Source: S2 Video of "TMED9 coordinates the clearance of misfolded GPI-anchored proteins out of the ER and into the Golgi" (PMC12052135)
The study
The authors use siRNA, a chemical inhibitor, imaging and biochemistry in cultured normal rat kidney (NRK) cells to test whether TMED9, a p24-family protein of the early secretory pathway, has a role in the trafficking of misfolded GPI-anchored proteins.

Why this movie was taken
It is the siRNA part of a live antibody-uptake assay. The NRK cells stably express YFP-PrP*, a misfolding prion protein mutant (C179A), and were treated with TMED9 siRNA. Knockdown varies from cell to cell, and TMED9 itself is not labelled here. Imaging began immediately after adding thapsigargin (an ER stressor), bafilomycin A1 (blocks lysosomal acidification and degradation) and Alexa Fluor 647 anti-GFP antibody, which can bind YFP-PrP* only where it is exposed at the cell surface. Top: YFP-PrP* (yellow). Middle: antibody (white/grey); antibody in the medium may give a faint background. Bottom: merge. Spinning-disk confocal; printed clock 0 to 100 min, about 5 min per frame (inferred from the clock). Scale bar 10 µm.

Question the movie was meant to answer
In TMED9-siRNA-treated cells, does the distribution of YFP-PrP* change over time, do cells acquire the antibody, and do neighbouring cells behave alike?

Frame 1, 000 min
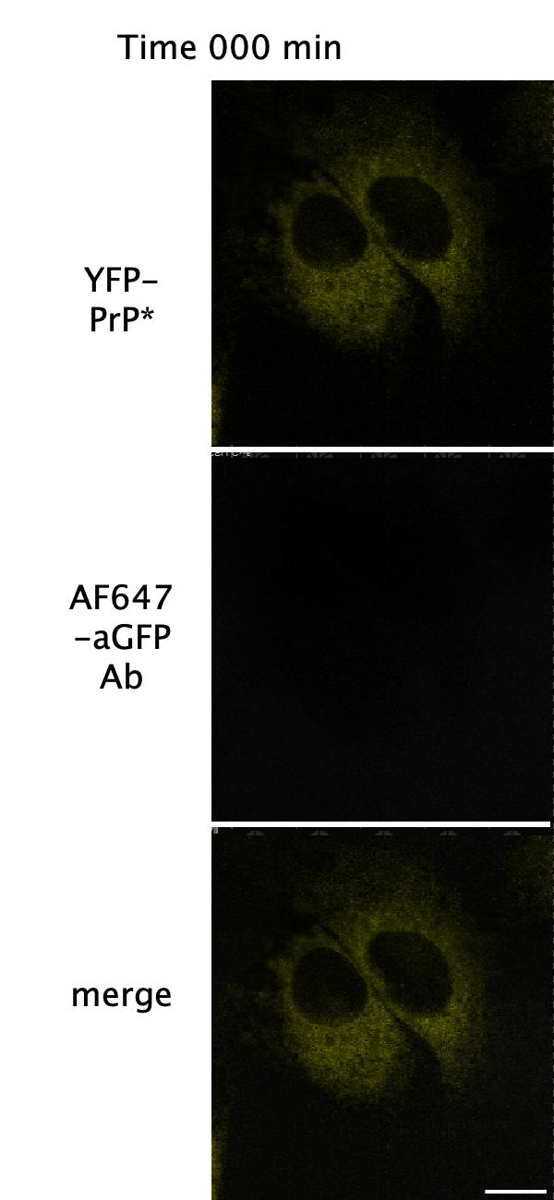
Two neighbouring NRK cells are holding their misfolded prion protein inside, apparently in the ER. YFP-PrP* fills the cytoplasm of both as a diffuse, finely mottled signal that surrounds and spares the nuclei, with no bright Golgi-like cluster, no outlined cell surface and no lysosome-like spots. A dark cleft separates the cells, so each can be followed on its own.

The C179A mutation removes a cysteine needed for PrP's disulfide bond, so the protein cannot fold properly. In earlier work, ER chaperones retained such GPI-anchored proteins until acute stress released them. They then left with p24-family proteins, passed through the Golgi, appeared briefly at the plasma membrane and were endocytosed to lysosomes. Here thapsigargin, which blocks the ER calcium pump, supplies the stress. Bafilomycin should preserve any cargo that reaches lysosomes, and the antibody should mark only molecules that were exposed at the surface, then travel inward with them.

The antibody channel is essentially empty, so neither cell shows detectable surface YFP-PrP* or uptake yet. This is the pre-export baseline. If export needs TMED9, well-depleted cells should keep this ER pattern and stay antibody-free, while a poorly depleted neighbour could still export; the frame cannot tell which cell is which.

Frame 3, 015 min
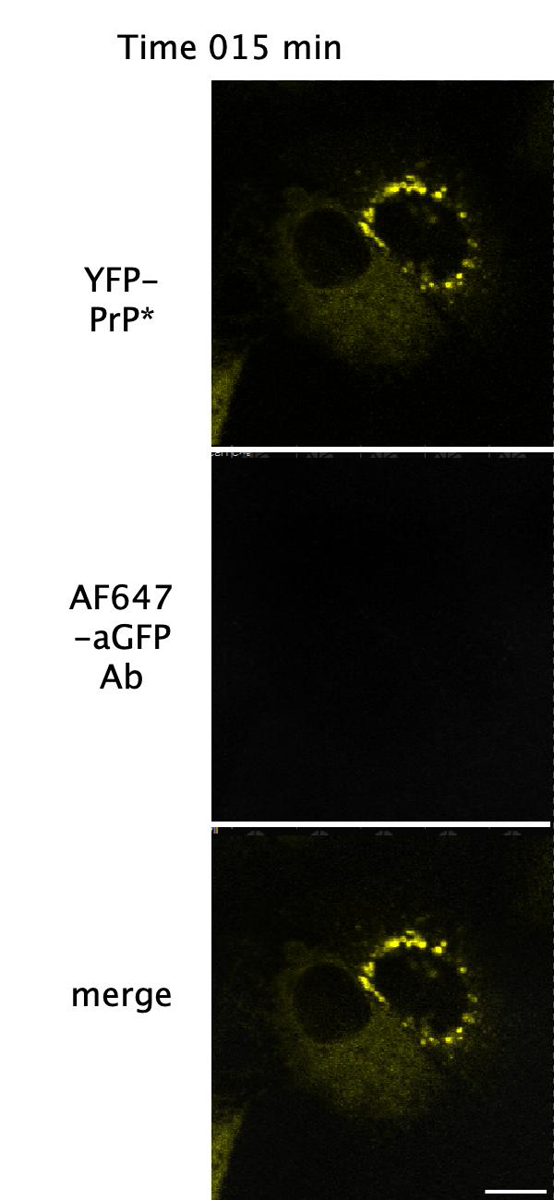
The two neighbours have now split: one cell is exporting its misfolded prion protein from the ER while the other still retains it. In the exporting cell, much of the YFP-PrP* had moved from the diffuse pool into scattered puncta around the nucleus by 10 min. By 15 min these are brighter and fewer, gathered into short ribbons hugging the nucleus. The surrounding cytoplasm has lost about half or more of its diffuse signal, but a faint halo remains, so the ER is still emptying. Loss of the ER pool as the puncta brighten, without a rise in the cell's total signal, points to redistribution rather than new synthesis, probably through ER exit sites and intermediate compartments into the Golgi. Without a Golgi marker, clustering within the ER is not excluded.

The adjacent cell keeps its mottled ER pattern, though dimmer than at the start, as does a third cell at the field's edge. All received the same thapsigargin, so uneven TMED9 depletion is the likely reason, though knockdown was not measured here.

Neither neighbour has detectable antibody, so the puncta are probably cargo on its way out, not yet endocytosed from the surface.

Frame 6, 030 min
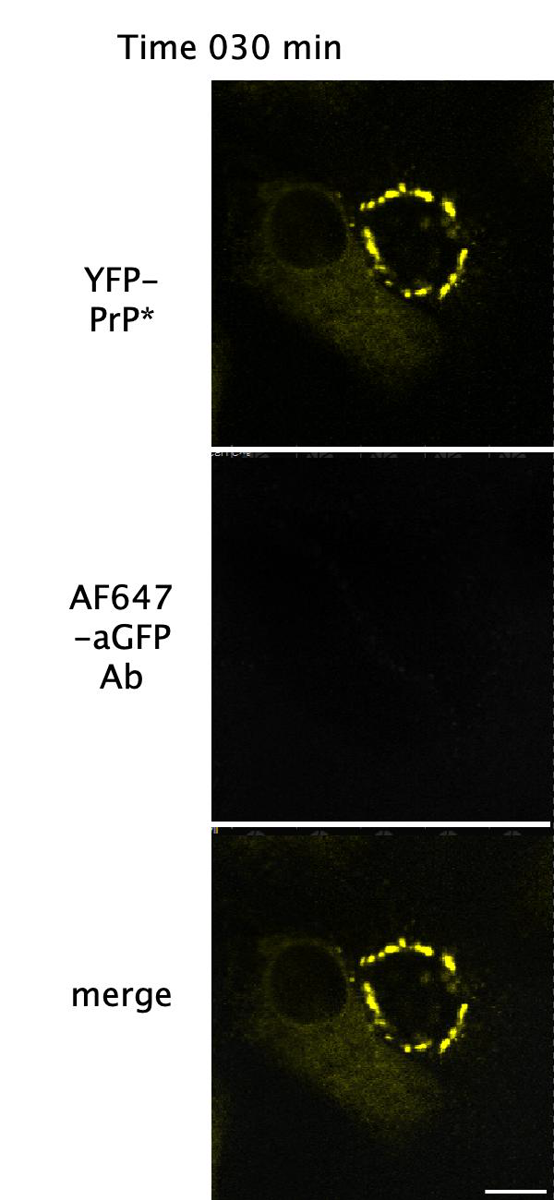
The exporting cell now holds most of its visible misfolded prion protein in what is probably the Golgi. Its diffuse pool has fallen to roughly a quarter of its starting level by 20 min, so the ER is largely emptied. Between 15 and 25 min its separate YFP-PrP* puncta join into thicker, brighter ribbons around the nucleus, and outlying spots become scarce. By 30 min the ribbons almost encircle the nucleus. This fits transport carriers delivering cargo to Golgi stacks and makes random clustering within the ER less likely, though there is still no Golgi marker.

The neighbour still retains its cargo: YFP-PrP* stays diffuse and faintly outlines the nucleus, as expected for the nuclear envelope, which is continuous with the ER. Half an hour of shared stress has not mobilised this pool, consistent with stronger TMED9 depletion.

At 25–30 min a barely detectable antibody trace follows the border between the two cells. It may be the first YFP-PrP* exposed at the exporting cell's surface, but it is close to background. The bright ribbons carry no detectable antibody, supporting cargo still on its outward route.

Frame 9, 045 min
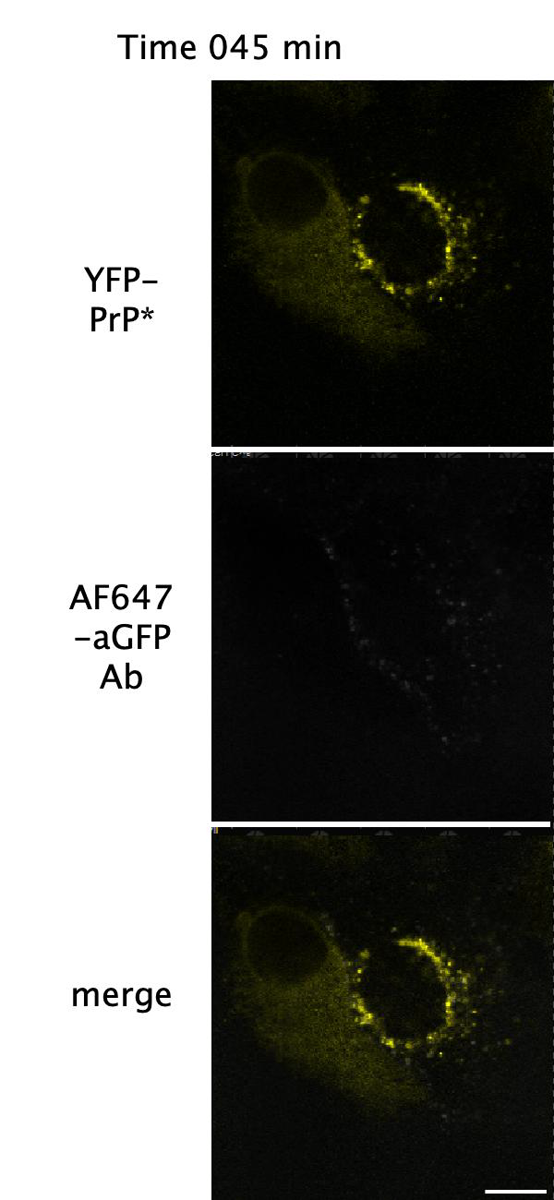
The exporting cell is now passing its misfolded prion protein from the probable Golgi to the surface, and some appears to be coming back in. The YFP-PrP* ribbons are still nearly continuous at 35 min, though small puncta already lie outside them. By 40–45 min the ribbons thin and break up while puncta spread into the cytoplasm, mostly on the side away from the neighbour. This fits a Golgi emptying through post-Golgi carriers, although Golgi fragmentation could contribute.

The faint border trace at 30 min now looks real: antibody strengthens there into a beaded line, marking exposed YFP-PrP*. Antibody spots also appear from 35 min and multiply among the exporting cell's outlying puncta. They are probably early endosomes, but surface clusters are possible. The main ribbons remain largely antibody-free, as expected for outbound cargo.

The neighbour keeps its ER and nuclear-envelope pattern without antibody spots inside. Its block is therefore probably at ER exit, upstream of the surface.

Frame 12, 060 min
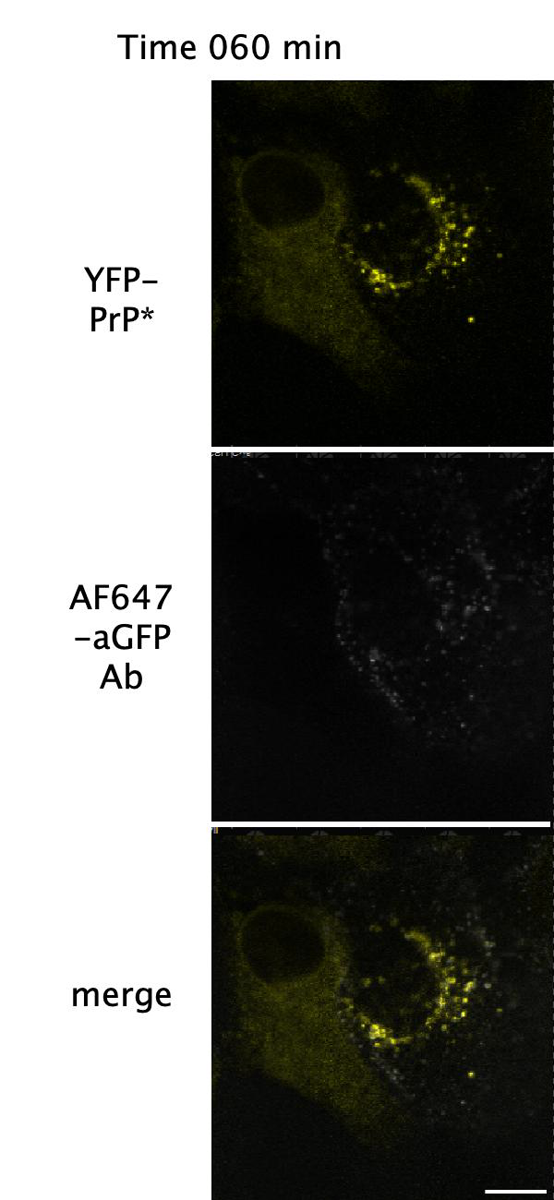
The exporting cell is still emptying its probable Golgi, and more of its misfolded prion protein is being exposed and taken in. From 50 to 60 min the YFP-PrP* ribbons break further into separate, rounder puncta, with gaps opening around the nucleus and the remaining cargo concentrated at its far side and lower end. These puncta probably mix Golgi remnants, outbound carriers and endosomes.

Antibody spots multiply alongside, gathering near the far-side puncta. Antibody coincides with several of those puncta at 50–55 min, and by 60 min with roughly half of the brightest YFP-PrP*, including the cluster at the lower end. That is well beyond chance overlap and is expected for cargo that has been to the surface and returned, although at this resolution endosomes lying against Golgi remnants could look the same. The upper arc and many dimmer puncta still lack antibody, so much of the pool has probably not yet cycled.

The neighbour keeps its ER pattern, with no antibody inside or along its free margins. The border label therefore probably belongs to the exporter, and nonspecific fluid uptake is a less likely source of the exporter's spots.

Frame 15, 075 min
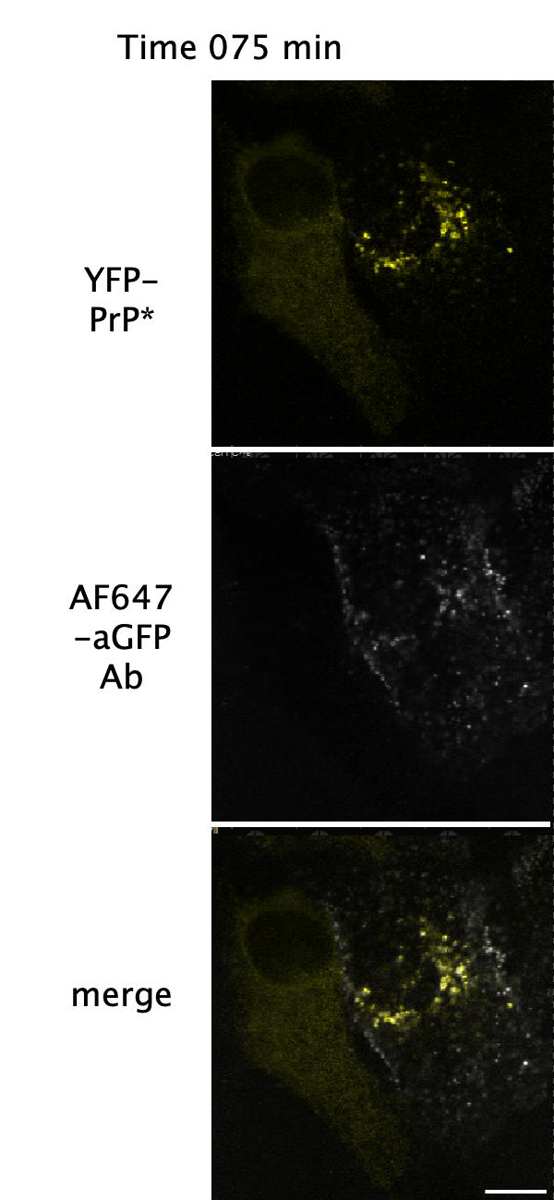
The exporting cell is now exposing its misfolded prion protein along more of its surface, and most of its brightest internal cargo has become antibody-labelled. By 65 min antibody follows the YFP-PrP* clusters on the nucleus's far side and also the lower arc, and about three-quarters of the brightest YFP-PrP* carries it through 75 min. This strengthens the case for endocytosis of surface cargo into late endosomes or lysosomes, where bafilomycin preserves it, although there is no lysosome marker. The bright perinuclear clusters can therefore no longer be read as mainly outbound Golgi cargo. They probably include returned cargo gathered beside, or possibly delivered into, the Golgi region. The arcs themselves loosen into smaller puncta by 75 min, and some of these still lack antibody.

Antibody at the border sharpens into a nearly continuous line. Lower down, a dark gap separates it from the neighbour, supporting its assignment to the exporter's membrane. A second antibody-rich band beyond the far-side puncta could be the exporter's surface or another cell's.

The neighbour extends a tapered process filled with diffuse YFP-PrP*, yet keeps its ER and nuclear-envelope pattern and stays antibody-free. It can still change shape, so its retention is unlikely to reflect simple cell death.

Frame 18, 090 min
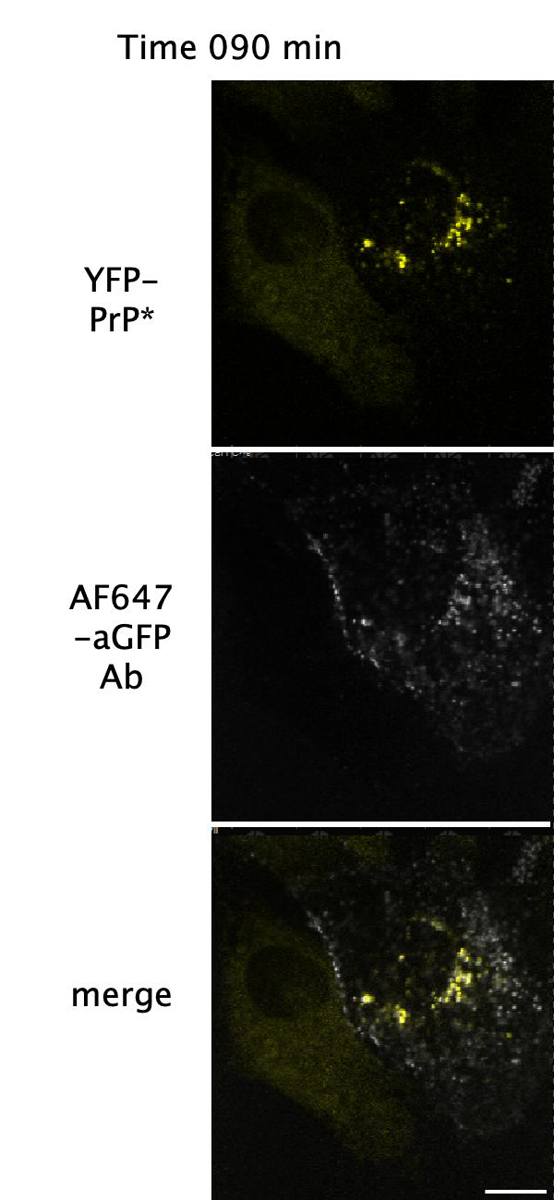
The exporting cell keeps taking back misfolded prion protein from its surface while its perinuclear store condenses into fewer clusters. Between 75 and 90 min, many small YFP-PrP* puncta disappear or merge, and the lower arc resolves into two compact spots. From 85 min nearly all of the brightest YFP-PrP*, on the far side as well as in these lower spots, also carries antibody. These clusters are therefore probably endosomes or lysosomes holding returned cargo, with Golgi remnants close by not excluded. Antibody also fills the far-side cytoplasm as a broad field of spots, most with little visible YFP-PrP*. They may be endosomes or surface patches with too little YFP to detect.

The neighbour retracts its tapered process into a blunt end and its nucleus shifts away from the upper border, opening a dark gap there. The antibody line stays with the exporter, strengthening its assignment to that cell's membrane. The neighbour remains diffuse and antibody-free, so its retention persists at 90 min despite continuing shape changes.

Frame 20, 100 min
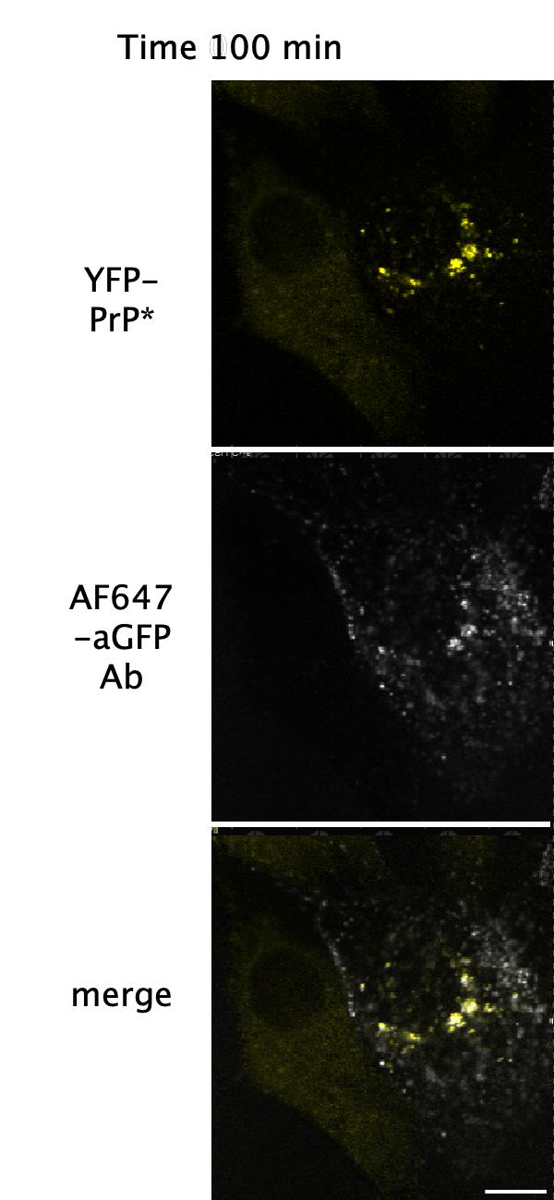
The exporting cell now holds nearly all of its brightest remaining misfolded prion protein in compartments that also contain antibody, so this cargo has probably been to the surface and come back. By 95 min the perinuclear arc over the top of the nucleus is fading and the far-side YFP-PrP* puncta are drawing together. By 100 min they form a few large clusters that coincide with some of the brightest antibody spots inside the cell. These puncta already carried antibody at 90 min, so the main change is coalescence, with antibody in them still intensifying. Endosomes fusing with one another or with lysosomes, kept undegraded by bafilomycin, would explain this. Overlap with leftover Golgi remains possible. Some smaller puncta still lack clear antibody, while the beaded border line shows that surface exposure persists.

The neighbour again stretches its lower end but keeps its YFP-PrP* in the ER pattern, antibody-free to the end. Neighbours therefore behave oppositely under the same stress. Uneven TMED9 depletion would explain this, but the movie cannot prove it without measuring TMED9 in each cell.

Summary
NRK cells hold misfolded YFP-PrP* in the ER until acute stress, here thapsigargin, releases it for export. At 0 min both neighbours showed a diffuse, ER-like pattern and no antibody. One cell then exported. Its diffuse pool moved into puncta by 10 min, formed perinuclear ribbons by 15 min, was largely drained by 20 min, and nearly ringed the nucleus in a probable Golgi at 30 min. Antibody marked the cell border clearly from 35 min, and spots appeared among the outlying puncta as the ribbons broke up at 40–45 min, indicating surface exposure and probable uptake. Antibody coincided with about half of the brightest YFP-PrP* at 60 min, three-quarters by 65 min and nearly all from 85 min. By 100 min the labelled puncta had merged into large clusters, probably endosomes or lysosomes protected from degradation by bafilomycin. The adjacent cell kept its ER and nuclear-envelope pattern and stayed antibody-free for all 100 min, though it moved and changed shape. Its block therefore probably lies at ER exit. Organelle identities are inferred from pattern and timing.

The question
The neighbours behave oppositely. One redistributes YFP-PrP* (10–30 min), exposes it at the surface (clear from 35 min) and accumulates antibody inside, increasingly together with YFP-PrP* (50–100 min). The other does neither, as the 30, 60, 75 and 100 min frames show. The movie answers clearly that distribution changes and antibody is acquired in some cells, and that neighbours differ. It answers only partly whether TMED9 is responsible: strong depletion in the retaining cell and weak depletion in the exporter would explain the split, but TMED9 was not measured, only two cells can be followed fully, and this movie contains no control-siRNA cells.

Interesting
1. The response looks nearly all-or-none: one ER drains while the other forms no obvious export puncta. Export may need a threshold of TMED9, or the cells may differ in stress response. In earlier work, depleting a related p24 protein, TMED10, also kept this cargo in the ER under thapsigargin [PMC10499038]. The contrast is clear, its cause uncertain. Test by staining TMED9 in the same cells after imaging, restoring siRNA-resistant TMED9, and recording calcium.

2. The retaining cell's YFP-PrP* dims by about a quarter within 15–20 min, then holds steady to 60 min without forming export puncta, and dims again as the cell spreads. Thinning or a focus shift could explain much of this, and some protein may be degraded or bleached; a dimming that stops argues against steady bleaching alone. Confidence is low. Test with an independent ER marker, z-stacks and a proteasome inhibitor.

3. Many antibody spots on the exporter's far side carry little visible YFP-PrP* (75–100 min), even as the bright clusters become doubly labelled. They may be sparsely loaded surface patches or endosomes, or belong to an overlapping cell. The pattern is clear, its identity uncertain. Test with a membrane marker, acid-stripping of surface antibody, and EEA1 and LAMP1 staining.

